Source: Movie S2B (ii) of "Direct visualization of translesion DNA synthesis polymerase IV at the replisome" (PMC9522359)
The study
The authors rebuild the Escherichia coli replication machinery (replisome) from purified proteins in a flow cell, without cells, and test what the translesion polymerase Pol IV does to it on undamaged DNA.

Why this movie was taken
It is one of a series of single-molecule examples with 0 to 300 nM Pol IV; this one is probably 50 nM. Pol IV was present only while replisomes assembled on the circular template with one nucleotide missing. Unbound protein was then washed out, and a start mix with all nucleotides, clamp, primase and SSB flowed in. The template is tethered to the glass by its tail. SYTOX Orange stains double-stranded DNA (shown in grey); the circular template appears as a bright spot. Pol IV is not visible here. TIRF microscopy, one cropped molecule, one panel. The printed clock runs from 0.0 to 359.1, presumably seconds, over 400 frames (about 0.9 s apart). Scale bar 5 µm, equal to 17.5 kb of double-stranded DNA under this flow.

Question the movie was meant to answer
How does the length of stained DNA on this one molecule behave over time, and is any change steady or uneven?

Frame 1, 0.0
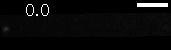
A single tailed circle of double-stranded DNA is tethered to glass by its tail, and purified *E. coli* replication proteins are set to copy it as a rolling circle. In the standard picture, DnaB helicase unwinds the parental duplex while Pol III, held on DNA by the β clamp, extends the leading strand around the circle. The displaced strand becomes the growing tail, SSB coats its single-stranded stretches, and primase lays down primers from which Pol III makes Okazaki fragments. Flow stretches the newly double-stranded tail and carries the circle away from its anchor, so the length of SYTOX Orange-stained DNA reports coupled synthesis on both strands, at about 3.5 kb per µm.

The experiment asks whether Pol IV, present only during assembly (probably at 50 nM), still affects synthesis after the wash, for example by slowing or interrupting it. Pol IV is unlabelled, so any polymerase exchange must be inferred from growth.

At clock 0.0 this molecule has no resolvable replicated tail: the stained DNA is one faint, compact spot, consistent with the unextended circle close to its tether. The frame cannot show whether a replisome is loaded, or whether the complete nucleotide mix has reached it.

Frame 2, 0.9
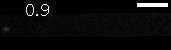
The template shows no measurable synthesis over this 0.9 s: the stained DNA is still one compact spot at its tether, with no replicated tail drawn out by flow.

That does not mean the replisome is idle. In other single-molecule work, *E. coli* replisomes copy several hundred base pairs per second (about 430 on average in PMC13276069), so even an active one would add only about 0.4 kb here. That is little more than 0.1 µm of tail, too little to separate from a diffraction-limited spot. An unloaded circle, a replisome still waiting for the full nucleotide mix and one just starting would all look the same, so neither a delay nor a Pol IV effect can be inferred yet.

The circle's total SYTOX signal is unchanged within its flicker, so no duplex DNA has been gained or lost.

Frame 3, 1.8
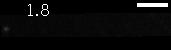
The circle has still made no measurable tail: its stained DNA remains one compact spot at the same place beside the tether, with no duplex drawn downstream by the flow. Its SYTOX signal is about as faint as before, so there is no sign of DNA gained or lost.

Over the 1.8 s recorded so far, a replisome running at the several hundred base pairs per second known from other work would have added about 1 kb, or roughly 0.3 µm of stretched tail. That is still within the blur of this spot, although steady synthesis at that rate should move the circle visibly within several more seconds. If the circle stays put beyond that, a replisome that is absent, stalled or still waiting for nucleotides would become more likely. Immobility alone would not point to Pol IV.

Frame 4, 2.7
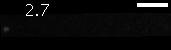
The circle still shows no measurable synthesis: its stained DNA remains a compact spot beside the tether, and no duplex tail extends downstream. Its SYTOX signal is about a quarter brighter in this single frame, but the circle has not moved, so this is probably flicker from dye exchange or motion within the TIRF field and not new DNA.

By now, a replisome working since clock 0.0 at the several hundred base pairs per second seen in other studies would have added roughly 1.5 kb, or about 0.4 µm, which is close to the smallest shift this spot could reveal. Fast synthesis from the first frame is therefore becoming a little less likely, but a slow start, a late start or no loaded replisome all remain possible. The wait carries no information about Pol IV yet.

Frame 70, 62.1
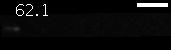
The replisome on this circle is active, after a clear wait. The circle stays at its tether until about clock 41, then moves out almost without interruption, and now sits about 1.7 µm downstream with a faint SYTOX-stained tail behind it. At this flow, that is roughly 6 kb of new duplex. The tail takes up SYTOX and stretches as duplex should, so primase and Pol III are probably converting the displaced strand into Okazaki fragments alongside leading-strand synthesis. This rules out the earlier possibility that no working replisome was loaded.

The tail therefore took only about 21 s to make, at a mean of roughly 250 bp per second. That is within the spread of rates for single replisomes, whose mean in one similar assay was about 430 (PMC13276069). Growth looks faster from about 55 onward, but over so few seconds thermal motion of the tail makes a higher rate tentative.

The wait probably reflects arrival of the nucleotide mix or slow initiation. A molecule made without Pol IV also sat still for about 50 s in its own recording, so the wait need not involve Pol IV.

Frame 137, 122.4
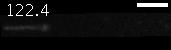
The replisome has kept copying the circle, carrying it about 4.6 µm farther downstream, so roughly 16 kb of new duplex has joined the tail since clock 62.1. The tail is now about 6.3 µm long, or 22 kb, and duplex along nearly all of it.

The minute averages about 260 bp per second, but growth within it is uneven. The circle almost stops from about 67 to 74, darts about 1.1 µm, or 4 kb, by 80, runs at about 215 bp per second to 110, then at about 360. Pauses of about 7 s occur in leading-strand replisomes without Pol IV (PMC13276069), so polymerase exchange or ordinary pausing is enough to explain this one. Its circle does not brighten, so no large amount of duplex is piling up there unseen. SYTOX signal and background both rise about 1.6-fold at 75, as the dart begins. That jump is not DNA, and a flow change or release from the glass could have helped the dart.

From about 112 a dim stretch trails the circle by roughly 1 µm. It is probably newly displaced strand, coated by SSB and not yet copied into Okazaki fragments.

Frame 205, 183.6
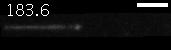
The replisome is still copying the circle, carrying it about 5.4 µm farther downstream and adding roughly 19 kb of duplex in 61 s. The tail is now nearly 12 µm long, or about 41 kb. The mean, about 310 bp per second, hides three paces: about 360 to clock 143, about 200 to 176, then a run of nearly 700 that is still under way. Such speed means that Pol III does most of the synthesis, since Pol IV with the clamp makes only about 5 nucleotides per second (PMC5643309). Brief Pol IV visits could slow the average, but so could Pol III exchange.

The dim stretch behind the circle travels with it and is darkest during the slow phase, at roughly half the tail's brightness from about 164 to 176. Uneven illumination would not follow the fork, so this is probably SSB-coated strand awaiting Okazaki synthesis, with lagging-strand copying trailing the fork by about 1 µm. As the run begins, the stretch stops following and the circle pulls ahead of it. It is already less dark, so lagging-strand copying is probably catching up, which may add a little to the apparent speed.

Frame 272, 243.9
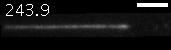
The replisome is copying faster on average, with sharp changes of pace: over 60 s the circle has moved about 7.6 µm farther downstream, adding roughly 27 kb of duplex, or about 440 bp per second. The tail is now about 19.4 µm long, near 68 kb. The run of nearly 700 bp per second continues to about 198, the circle then stands still until 207, jumps about 1.2 µm within a few seconds, and goes on at about 350. Total stained DNA also levels off during the stop, and the circle does not brighten, so duplex synthesis really pauses instead of hiding in the spot. A replisome that pauses and resumes keeps its helicase on the circle. Polymerase exchange could do this with or without Pol IV.

The dim stretch left behind near 183 regains full SYTOX by about 195, as expected if an unfinished lagging-strand stretch was completed. A second one forms behind the circle and, from about 223, stays where it is, about 16.5 µm from the tether, while the circle moves on. It now lies about 2.5 µm behind the circle. It is probably an SSB-coated gap whose Okazaki fragment was missed or left incomplete. SYTOX and background brighten together near 225, which is not new DNA.

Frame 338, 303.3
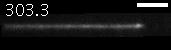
The replisome slows and then stops. It carries the circle on at about 220 bp per second until about clock 276, adding 7 to 8 kb, and then the circle hardly moves for the remaining 27 s. The tail is now nearly 22 µm, or about 76 kb. The minute's mean of about 130 bp per second therefore joins half a minute of slower copying to a near-complete halt. Total stained DNA levels off too, so duplex is not being made and hidden at the circle. Better stretching of a longer tail would push the apparent rate up, not down.

This comes after the fastest minute, the reverse of what simple early loss of Pol IV after the wash would predict. A molecule made without Pol IV also stopped abruptly, at about 17 µm, so Pol IV is not needed to explain a halt. Pol III turnover, a stalled or lost helicase, or retained Pol IV re-engaging are all possible.

The dim gap persists about 16.5 µm from the tether. It shifts outward slightly as the tail lengthens and wavers together with the circle's end, so it belongs to the DNA and is not uneven illumination. An unfilled, SSB-coated lagging-strand gap fits best.

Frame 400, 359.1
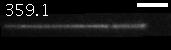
The replisome creeps on briefly and then stops: the circle gains about 0.75 µm, or 2 to 3 kb, by about clock 337, roughly 85 bp per second, and nothing after that. The gap behind it shifts much less than the circle, so most of this gain is new DNA near the fork and not extra stretching. From about 340 the end settles back by about 0.3 µm, and from 356.4 to 359.1 it swings by about 0.7 µm, as thermal motion or small flow changes would do. The tail ends near 22.3 µm, about 78 kb.

Across the movie, growth was uneven: a 41 s wait, then about 260, 310 and 440 bp per second in successive minutes, broken by pauses near 70 and 203, then slowing, a halt near 276 and a last weak creep. In a related assay *E. coli* leading-strand replisomes averaged about 50 to 65 kb before all synthesis had stopped (PMC4041431), so helicase or polymerase loss is plausible. A long pause is too, and retained Pol IV cannot be inferred from one molecule.

The gap about 16.5 µm from the tether persists, with its depth varying between frames but no lasting trend. It is probably an SSB-coated gap that was not filled, and the DNA beyond it stays attached.

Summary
DnaB unwinds the circular template while clamp-bound Pol III copies it. The displaced strand is primed and converted to duplex as Okazaki fragments. Flow stretches this SYTOX-stained tail, so its length reports synthesis on both strands.

The circle stayed at its tether until about clock 41, then made about 76 kb by 276, a mean of about 320 bp per second. Rates ranged from about 200 (80 to 110 and 143 to 176) to nearly 700 (178 to 198), with near-complete pauses at about 67 to 74 and 199 to 207, each followed by a fast catch-up. Growth slowed to about 220 after 244 and halted near 276. A weak creep added 2 to 3 kb by about 337, and the tail ended near 22.3 µm, about 78 kb, without breaking.

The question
The stained DNA lengthens from an unresolved spot to about 22 µm, and the change is uneven: a lag, phases of different speed, at least two pauses of 7 to 8 s, then a stop. Stained DNA also levels off during the pauses and the stop, and the circle does not brighten, so they are lulls in duplex synthesis. Thermal motion hides steps below about 0.3 µm, and a flow change or sticking to the glass may have helped some jumps. The paper's example without Pol IV is also uneven: it waits about 50 s, runs at roughly 200 to 850 bp per second, and stops near 17 µm, about 59 kb. Unevenness and stopping are therefore not signs of Pol IV by themselves. One molecule each, with an uncertain dose here, cannot show whether Pol IV changed rate or length.

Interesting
1. The replisome pauses and resumes twice before its lasting halt. The helicase probably stayed on during the pauses while a polymerase was exchanged or reset, and it or the polymerase was probably lost at the end. I am confident of the timing but not of the cause. Test: image labelled DnaB, Pol III and Pol IV and ask which leaves or binds at each pause, across doses.

2. A dim stretch follows the circle by about 1 µm, is darkest during slow copying from 143 to 176, and fills after the circle runs ahead. A second one stays behind from about 223, about 16.5 µm from the tether, and is never filled. It moves with the DNA, which argues against uneven illumination, so an SSB-coated gap from a missed or unfinished Okazaki fragment is likely. A similar gap appears without Pol IV and mostly fills near 185, so gaps need not involve Pol IV. Confidence is moderate. Test: labelled SSB, and varied primase or clamp.

3. The finished tail is dimmest near the tether and brightens toward the circle, although the same first few micrometres were evenly bright while the tail was short. Flow pulls hardest at the anchor, so DNA there is probably stretched most and holds fewer base pairs per micrometre. Incomplete early lagging-strand synthesis would have looked dim from the start. Confidence is moderate, because illumination may also differ along the tail. Test: the same profile on fully duplex DNA at several flow rates.

